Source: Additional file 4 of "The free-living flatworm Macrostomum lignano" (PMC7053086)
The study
A review introducing Macrostomum lignano, a small, transparent marine flatworm from the sand of upper intertidal beaches, as a laboratory animal. It covers habitat, culture, biology and experimental methods. Adults are 1-2 mm long and about 0.3 mm wide, have paired eyes, and move by coordinated beating of the cilia on their epidermis. In the laboratory they are kept in Petri dishes with artificial sea water and diatom algae as food.

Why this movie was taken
It illustrates the behaviour of a group of worms with respect to light, as part of the description of laboratory culture. Many whole worms are filmed in a single view; they appear as small pale elongated shapes on a dark background. The word "Light" is printed at the left of the picture in the first frame. No fluorescent marker or treatment is mentioned. The worm line, container, light source and its direction, frame interval, playback speed and scale are not given, and no clock or scale bar is visible in the frames supplied.

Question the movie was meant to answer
Does light affect where the worms go or how they move, and if so, how?

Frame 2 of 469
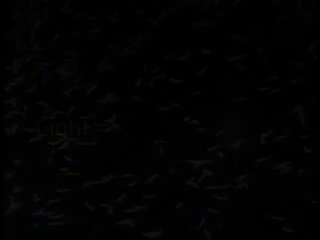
Each pale streak is a whole *Macrostomum lignano*, and this crowd of well over a hundred worms is a population-level test of how a simple nervous system turns light into movement. From other work, beating epidermal cilia drive the worm's gliding, while muscles under the epidermis bend and steer the body. The paired eyes at the head end feed a small brain, and comparing light between the eyes, or over time as the head swings, could bias turning. The movie asks whether light directs the worms toward or away from a source (phototaxis), or merely changes how fast they move or how often they turn (photokinesis), which could also redistribute them.

At this moment the worms are dispersed through the whole field. Many bodies are straight, as in gliding, while others are bent or hooked, probably turning; some overlap, so single animals cannot always be separated. Many lie roughly along the axis toward the side labelled "Light", but heads and tails are not resolved, so their direction of travel is unknown. They may be somewhat denser on that side, though there is no tight cluster. The frame's darkness may be a video fade-in, so it cannot show whether the stimulus is on. This is the distribution against which any later shift can be judged.

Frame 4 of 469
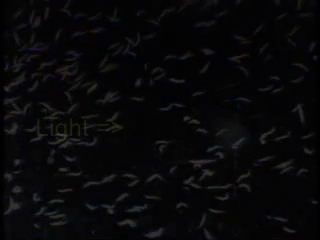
The worms have not visibly relocated: individual bent, straight and overlapping bodies can be matched across the interval in almost the same places and postures. Too little time has probably passed for ciliary gliding to carry a worm a noticeable fraction of its body length, so this stillness does not mean the animals are at rest or indifferent to light. The printed label brightens along with the worms, which supports a video fade-in rather than a lamp switching on, so this is not a stimulus onset.

The clearer view strengthens the impression that worms are denser on the label side, especially in its upper part. Many in the lower half lie along the arrow's axis, while those above are more obliquely oriented. The arrow now legible beside "Light" probably marks the direction the light travels, away from the label, though it could instead point to the source. Without resolved heads or displacement, this unevenness could be a starting condition or an earlier response.

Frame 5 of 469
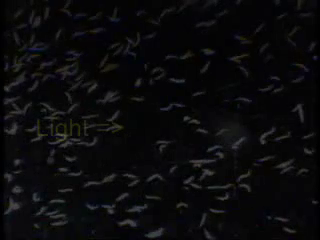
The worms show no resolvable gliding or turning over this single-frame step. Near the label, the same straight, hooked and overlapping bodies keep their positions and curvature, and the crowd is still denser on that side. Even the strongly bent animals have not visibly straightened or swung, so whether they are steering, as suggested earlier, or holding a bend remains untested. Their cilia could be beating throughout, since cilia and small displacements are far below what this view resolves.

The worms and the printed label continue to brighten together, again fitting a fade-in rather than a change in the worms' illumination. The unchanged distribution therefore says nothing yet for or against phototaxis or photokinesis. Separating them will need tracks long enough to show whether the worms share a heading relative to the light, or only change speed or turning rate.

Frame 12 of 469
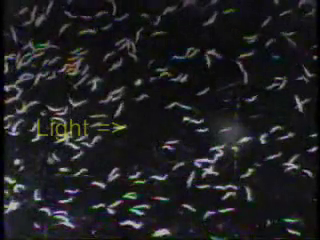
The worms are now visibly gliding, and many that can be followed head the same way: away from the "Light" label, along the arrow. Just below the label, a curved worm straightens while advancing about half its length, and neighbours lying along the arrow slide lengthwise in the same direction. Cilia probably supply this thrust, while body-wall muscles redirect it. The postures said earlier to be untested do change, so at least some bends are active steering.

Other worms barely shift, including several compact bodies at the label-side edge. That argues against a camera shift, though a weak current remains possible; the stationary worms may be resting or held by their adhesive tail organs, known from other work.

If the arrow shows the light's travel, this common heading favours negative phototaxis, because a change in speed or turning rate alone need not align the worms. The label side is still crowded, however, and there is no unlit comparison.

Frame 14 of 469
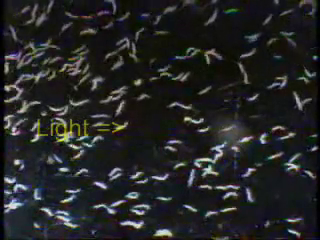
The worms continue the slow gliding already under way, with no sign of a new response. Several near the lower edge slip a small fraction of a body length along their own axes, away from the label, as do a few in the upper half. Movement along the body axis fits ciliary propulsion better than a current, which would also carry worms sideways.

Some animals change posture instead. On the far side, one worm arches more strongly as it edges forward, and a crossed pair opens into a Y, so the two bodies have shifted relative to each other. Body-wall muscles probably drive these bends. Other worms, including the compact curled one nearby, barely move, so activity still varies across the group.

The brief tint over the lower field is a video fault, not a light stimulus. The shared heading still fits negative phototaxis, but these steps are too small to have changed the crowding near the label.

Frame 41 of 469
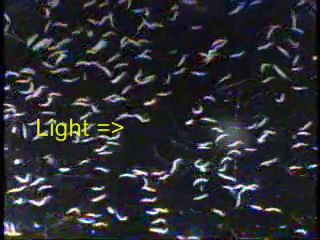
The worms now make net progress, gliding away from the label along the arrow while repeatedly bending. Below the label, one worm advances about one to two body lengths, passing through straight, hooked and arched postures, and a loosely paired couple beside it travels slightly farther. Such bending could swing the paired eyes across the light field and let the brain correct the heading, though no heads are resolved. An oblique neighbour turns around a fixed oval body and then follows the arrow's axis. Individual bending and turning argue for self-propelled gliding, although a weak current could still contribute.

The upper label-side crowd has loosened, and more of its worms lie near the arrow's axis, yet that side is still populated and no cluster forms opposite. This sustained heading strengthens the case for negative phototaxis if the arrow shows the light's travel. Some compact bodies read earlier as possible resting worms have not moved at all and may be debris.

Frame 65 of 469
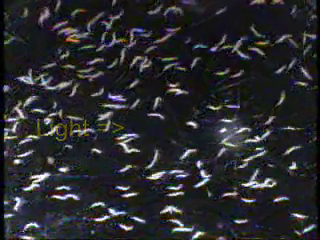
The worms keep gliding away from the label at roughly their earlier pace, and deviations from this heading are now visible. In the lower half, a loose column of worms lying along the arrow advances about one to two body lengths, with members progressing unequally, as expected of self-propelled animals rather than bodies carried by a uniform current.

A small worm below the label swings crosswise, hooks, then realigns with the arrow, which looks like course correction, probably through body-wall muscles acting on light sensed by the eyes. Contact may also redirect worms: one emerges from a crossing group pointing across the arrow and has not yet realigned. The light bias therefore seems to steer worms without locking their direction.

The label side stays populated, and no crowd builds opposite, probably because worms enter and leave the view. The words fade while the worms stay bright, so this is the caption ending, not the light switching off.

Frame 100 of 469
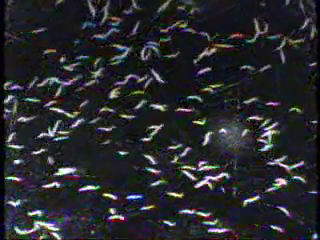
The worms sustain their drift away from the labelled side, and the pace of individuals now separates clearly. In the central lower field, two touching worms that formed a V come apart: the leader glides nearly two body lengths, the follower only a little more than one. Farther back toward the label, a worm swings across the arrow and bends into a hook, then opens out and rejoins the common heading. Body-wall muscles probably make this turn, while cilia keep up the thrust.

The bias does not bind every animal. On the far side, one straight worm glides steadily across the arrow for more than two body lengths, until it meets another near the top. That sideways run makes a uniform current a poor explanation for the group's motion; the worm may not be responding to light, or may be following another cue.

Continued travel away from the label still favours negative phototaxis if the light comes from there: about nine in ten of the moving worms go that way. The label side has begun to thin, though it is not empty, and there is no reversed-light comparison.

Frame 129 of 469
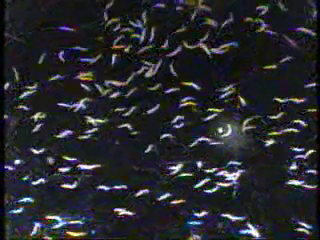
The worms keep drifting away from the label, but contacts and strong turns increasingly shape individual paths. A thick body, probably two overlapping worms, on the label side of the lower half glides just over one body length along the arrow. On the far side, a stacked group spreads into more separate, roughly parallel worms as it advances, so touching does not bind them together.

Near the hazy patch, one worm reaches a fixed compact spot, then bends into a C around its far side. This could be touch-guided steering by body-wall muscles or a chance turn. Just beyond, a tightly curled worm stays put, then opens into a wide arch, so a compact shape can be a paused or turning animal, although some earlier compact bodies near the label still have not moved.

Farther down, another worm swings crosswise and glides about one length to the lower edge. Upper worms also remain more mixed in orientation than lower ones, so any negative phototaxis biases headings without overriding turning or contact.

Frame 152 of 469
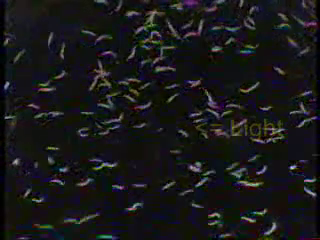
The worms have probably just had their light direction reversed. A second caption now names the light on the opposite side with its arrow flipped, creating the comparison missing so far. The hazy glow disappears and the lower worms lose most of their extra brightness while the upper ones lose little, which fits a change of lamp better than an even video fade.

The group has not yet reversed. In the lower middle, a loose file of three worms glides steadily along the original heading, the rearmost covering about one and a half body lengths, so these worms now travel toward the newly labelled side. The worm bent around the fixed spot straightens and moves off obliquely, showing that its detour was temporary. Farther back, one worm is coiled into a C, but similar coils occurred before the switch. Sustained travel has by now carried many worms off the label side, which holds about a third fewer than at the start.

Any steering response, through the eyes, brain and body-wall muscles, probably needs longer to appear. Negative phototaxis predicts that headings will reverse; a steady current or fixed directional preference predicts they will not.

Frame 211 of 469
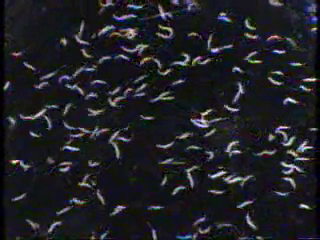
The worms answer the reversed light with a near-synchronous turn and are already travelling back. After a brief dark gap the field is relit with the upper half now the brighter, as a lamp in a new place would do. Within a few frames straight bodies hook, and about fifteen frames after the relighting most are C-shaped or lie across the light axis, many bulging toward the new light side, as expected if the head doubles back from the old heading. Most then straighten and realign, a few staying hooked or crosswise. By about frame 190 the group glides away from the second light at close to its earlier pace, and by the end roughly nine in ten of the moving worms go that way.

Stronger muscle contraction along one flank probably makes each turn while cilia keep the worm moving. In planarians, pigment cups shade the photoreceptors, and worms without the pigment still turn from light, only more slowly [PMC4446096]. If these eyes work alike, a moved lamp would change their signals and drive turning until the head points away again.

A steady current cannot produce this, and greater speed or random turning alone would not restore a common axis, so it strongly supports negative phototaxis. The upper worms, now the better lit, resume the common course slightly sooner than the lower ones, though the difference is small. A startle at the lamp change could add to the first bend but not to the sustained return.

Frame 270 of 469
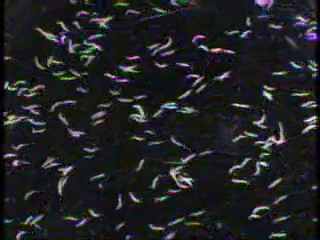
The worms keep travelling away from the newly labelled light side, holding the reversed heading throughout. One worm on the light side, near the hazy patch, straightens out of a hook and glides steadily for about three body lengths. The loose upper group shifts the same way, and more worms reach the opposite edge, so the side they had left is filling again. This sustained run confirms that the earlier turn was steering into a new course and not just a startle.

Because the heading reversed with the lamp, negative phototaxis is now the best explanation. Moving worms glide at the same speed as before the switch, roughly a body length every 18 frames, so light acts here on direction, with no sign of an effect on cruising speed. The eyes probably keep biasing muscle-driven turns while cilia supply the thrust.

Compliance is still uneven. Near the hazy patch, a few worms stay curled and overlapping for much of the interval before the knot opens, so contact probably delays their departure, and some others still lie crosswise.

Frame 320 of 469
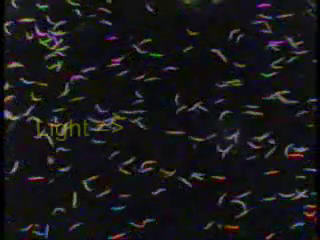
The worms sustain their flight from the second light, then probably meet another reversal: by the end the caption again names the original side, its arrow flipped back. Until then, a straight worm above the hazy patch glides about two body lengths away from the second light at a nearly constant pace. Another covers nearly three before running into a touching group, from which one crosswise worm departs obliquely. Steady ciliary thrust with brief muscle-driven detours probably explains both paths. Fresh worms keep entering along the second light's edge, so crowding reflects traffic through the view as much as gathering.

The crowded worms in the upper far corner advance less, many hooked or crosswise, probably slowed by contact.

No common turn is visible yet; nearly all worms keep their headings, now toward the newly labelled side, as just after the first switch. The dimming may be the lamp change or a video fade. Negative phototaxis predicts a second mass turn; failure to turn would suggest habituation or a one-off response.

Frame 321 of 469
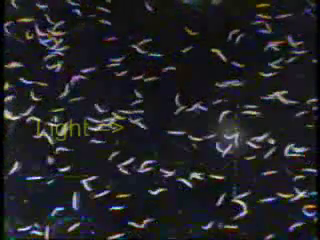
The worms have not yet visibly answered the switched light: over this single-frame step, straight, hooked and crossed bodies keep their places and curvature, with no resolvable gliding or turning. Any steering by the eyes, brain and body-wall muscles needs longer than this to show.

The worms and the haze near the light-side cluster brighten sharply while the caption stays about equally faint. That probably reflects the lamp returning on the original side more than a fade of the whole picture, though the caption may fade separately and compression could contribute.

The clearer view qualifies my last note: besides the straight worms along the light axis, a fair number across the field are hooked, V-shaped or crosswise. These shapes were already present a frame earlier and include contacts, so they could be early responders or ordinary detours. The test of negative phototaxis is whether the straight worms now bend together too.

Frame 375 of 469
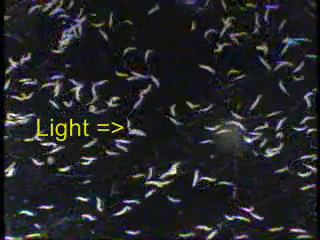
The worms answer the restored light direction with a second mass turn, the outcome negative phototaxis predicted, so the first response was neither a one-off nor lost to habituation. As the caption strengthens, straight bodies hook across the whole field. Soon most are C-shaped or crosswise, many bulging toward the new light side as their heads probably double back. They then swing through oblique postures and straighten, a slower phase than the initial bending. Flank muscles probably make the turn under a changed signal from the shaded eyes. As after the first switch, the group is half turned about fifteen frames after the lamp returns, and by about frame 348 it is gliding away from it.

Recovery is uneven. The brighter lit lower worms turn about six frames ahead of the upper ones; most again lie along the light axis, and by the end nearly all that move are travelling away. Most moving upper worms also head away, but many run obliquely or still lie crosswise. Weaker light may slow them, as in planarians, which orient away faster in stronger light [PMC4446096]; light arriving at a different angle, or contacts, could also contribute. Below the label, one worm that can be followed with reasonable confidence advances about a body length along the arrow before bending crosswise again. The round body near the label never bends or moves, which favours debris.

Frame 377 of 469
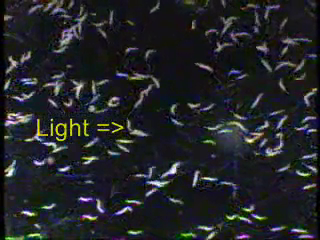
The worms that have finished turning continue their run away from the light, already at full pace. In the lower field, many bodies lying along the arrow slip lengthwise by roughly a tenth of a body length, nearly all away from the label. Crosswise neighbours and the fixed round body hardly shift, so this is not a camera movement, and it fits ciliary thrust along each worm's own axis.

Other animals lag behind. Above the label, one curled worm tightens into nearly a ring, probably by contracting the muscles of one flank, while many upper worms stay oblique. Most of the upper worms that move nevertheless drift away from the light, so an oblique body does not by itself mean an unresponsive worm. Well above the hazy patch, a straight worm slides obliquely toward the label side, so it has either not yet turned or is not following the light. The steps are too small to show whether the upper group will come fully into line.

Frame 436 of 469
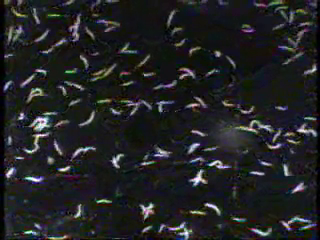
The upper worms now complete the turn that the lower ones finished earlier, so their lag looks like slower reorientation, not failure to respond. A loose upper band on the label side swings into line with the light axis and glides along the arrow, though oblique worms remain above it. The group has thus regained its first heading under the first light, which strongly supports negative phototaxis.

The worm earlier seen sliding toward the label was probably a late responder or nonresponder: it continues for about two more body lengths, then arches, meets another worm and ends crosswise without further progress.

Contact still competes with steering. In the lower field, a loosely paired couple travels about two and a half lengths along the arrow, repeatedly crossing. By contrast, a crosswise worm nearer the middle barely moves as hooked neighbours join it in a star-shaped tangle, and a knot at the label-side edge creeps forward. Cilia probably keep beating against these obstructions while muscles bend the bodies around them.

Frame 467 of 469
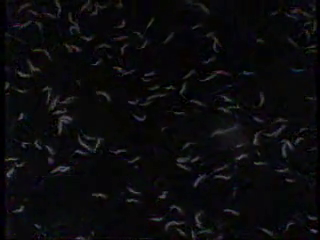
The worms keep gliding away from the label side, and those delayed by contact now break free and rejoin the heading. Below the label, a crosswise worm hooks, swings into line and advances about a body length along the arrow. Two hooked worms beyond it uncouple and drift the same way, while a long arched body, probably two overlapping worms, separates as its leader covers nearly two lengths. Both star-shaped tangles open, and the label-side knot fans out without fully dispersing. Contact therefore postpones the response rather than cancelling it, probably because cilia keep driving while flank muscles work each body loose.

Some upper worms remain oblique. The final dimming is probably the video's fade-out, and no mass turn accompanies it.

Two reversals of heading after two lamp switches make negative phototaxis the best explanation. The role of the eyes remains an inference, since no eyeless or unlit worms were tested.

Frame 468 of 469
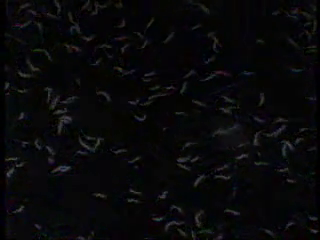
The worms do not visibly move or turn over this single-frame step. The looped group of touching worms below the label keeps its outline, and the straight worm just beyond it and the fixed round body hold their places. Cilia are probably still beating, since one frame is too short for gliding at the earlier pace to show.

The whole picture dims further with no change in posture, which fits the closing fade. Even if a lamp had gone off, the worms would not have had time to answer, because both earlier mass turns began only some frames after the switch.

The movie therefore ends with most gliding worms still bound away from the light, but with the response still uneven: hooked, oblique or touching bodies remain in both halves of the field, and the lower worms are no longer clearly better aligned than the upper ones. Negative phototaxis remains the best reading, acting as a bias on heading that contact and individual turning can interrupt.

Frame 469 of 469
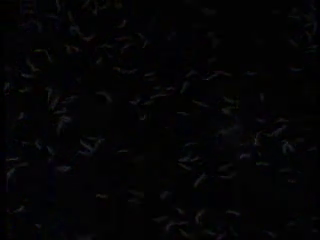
The worms show no resolvable gliding or turning in this last step. The arched worm in the middle of the label side, the looped group below it and the loosened label-side knot all keep their places and general outlines. Some bodies seem shorter or fainter, but they lose detail as the closing fade darkens the picture, so this is not contraction or departure. Cilia and flank muscles are probably still at work, on a scale too small to show in one frame.

The answer therefore rests on the two earlier reversals: light mainly sets where the worms head, and they steer away from it, while contact and individual turning delay or divert them. In a sand-dwelling animal, such avoidance would probably help keep it below the exposed surface, though the movie does not test that. Any smaller effect of light on speed also stays open, without an unlit comparison.

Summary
*Macrostomum lignano* worms glide on beating epidermal cilia while body-wall muscles bend and steer them (known from other work). Light, probably sensed by the paired eyes, biases where they head. No clock is shown, so times are frame numbers.

From the first clear frames to about 157, roughly nine in ten moving worms glided away from the "Light" label, along its arrow, with individual detours, and the label side thinned by about a third. Around 150–155 a caption named the opposite side and the lighting pattern changed. The worms then hooked almost together, were half turned by about 169, and by about 190 were travelling away from the second light, as they did until 320. The lamp returned to the first side at 321; a second mass turn was half done by about 337, and the group was moving away again by about 348. Lower worms led; upper ones ran obliquely and came back into line by 436. Touching worms were delayed, but several later broke free. The earliest and final frames show mainly video fades.

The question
Yes: light affects where the worms go, chiefly by setting their heading away from it. The movie answers this part clearly, provided the captions mark the lamp positions; the change in lighting at each switch supports that. The heading followed the captioned light through two reversals: original course (12–152), first turn and return travel (211, 270), second turn and recovery (375, 436). A steady current or fixed directional preference cannot explain this, and changes in speed or random turning alone would not restore a common axis. Negative phototaxis is therefore the best explanation. How light affects movement is answered partly: a change of direction triggers turning, while cruising speed was alike under both lights, roughly a body length every 18 frames. The role of the eyes and behaviour in darkness remain untested.

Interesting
1. The two turns kept similar time: bending began a few frames after each relighting, and the group was half turned after about fifteen frames, nearly the time a worm takes to glide its own length (152–211, 321–375). The pace may be set by how fast a bending worm swings its head round, or by how fast its brain integrates the new signal. I am confident of the timing, not its cause. Test: record lamp timing and track heads at several intensities, with and without eyes.

2. The brighter half of the field did better under each light: lower worms turned about six frames sooner and aligned better under the first light, upper worms resumed slightly sooner under the second (169–211, 321–436). Stronger light may speed orientation, as in planarians [PMC4446096]; but upper worms held an oblique course under the first light even before any switch, so beam angle may matter too. I am fairly confident of the pattern, not its cause. Test: map the light, rotate the dish and repeat with isolated worms.

3. Contact delayed or diverted worms without permanently cancelling their response: tangles formed by frame 436 and opened by frame 467. Touch may compete with light in steering, or bodies may simply obstruct one another. I am moderately confident of the delay, since overlaps hide individuals. Test: vary density and compare worm contacts with inert obstacles, in light and darkness.

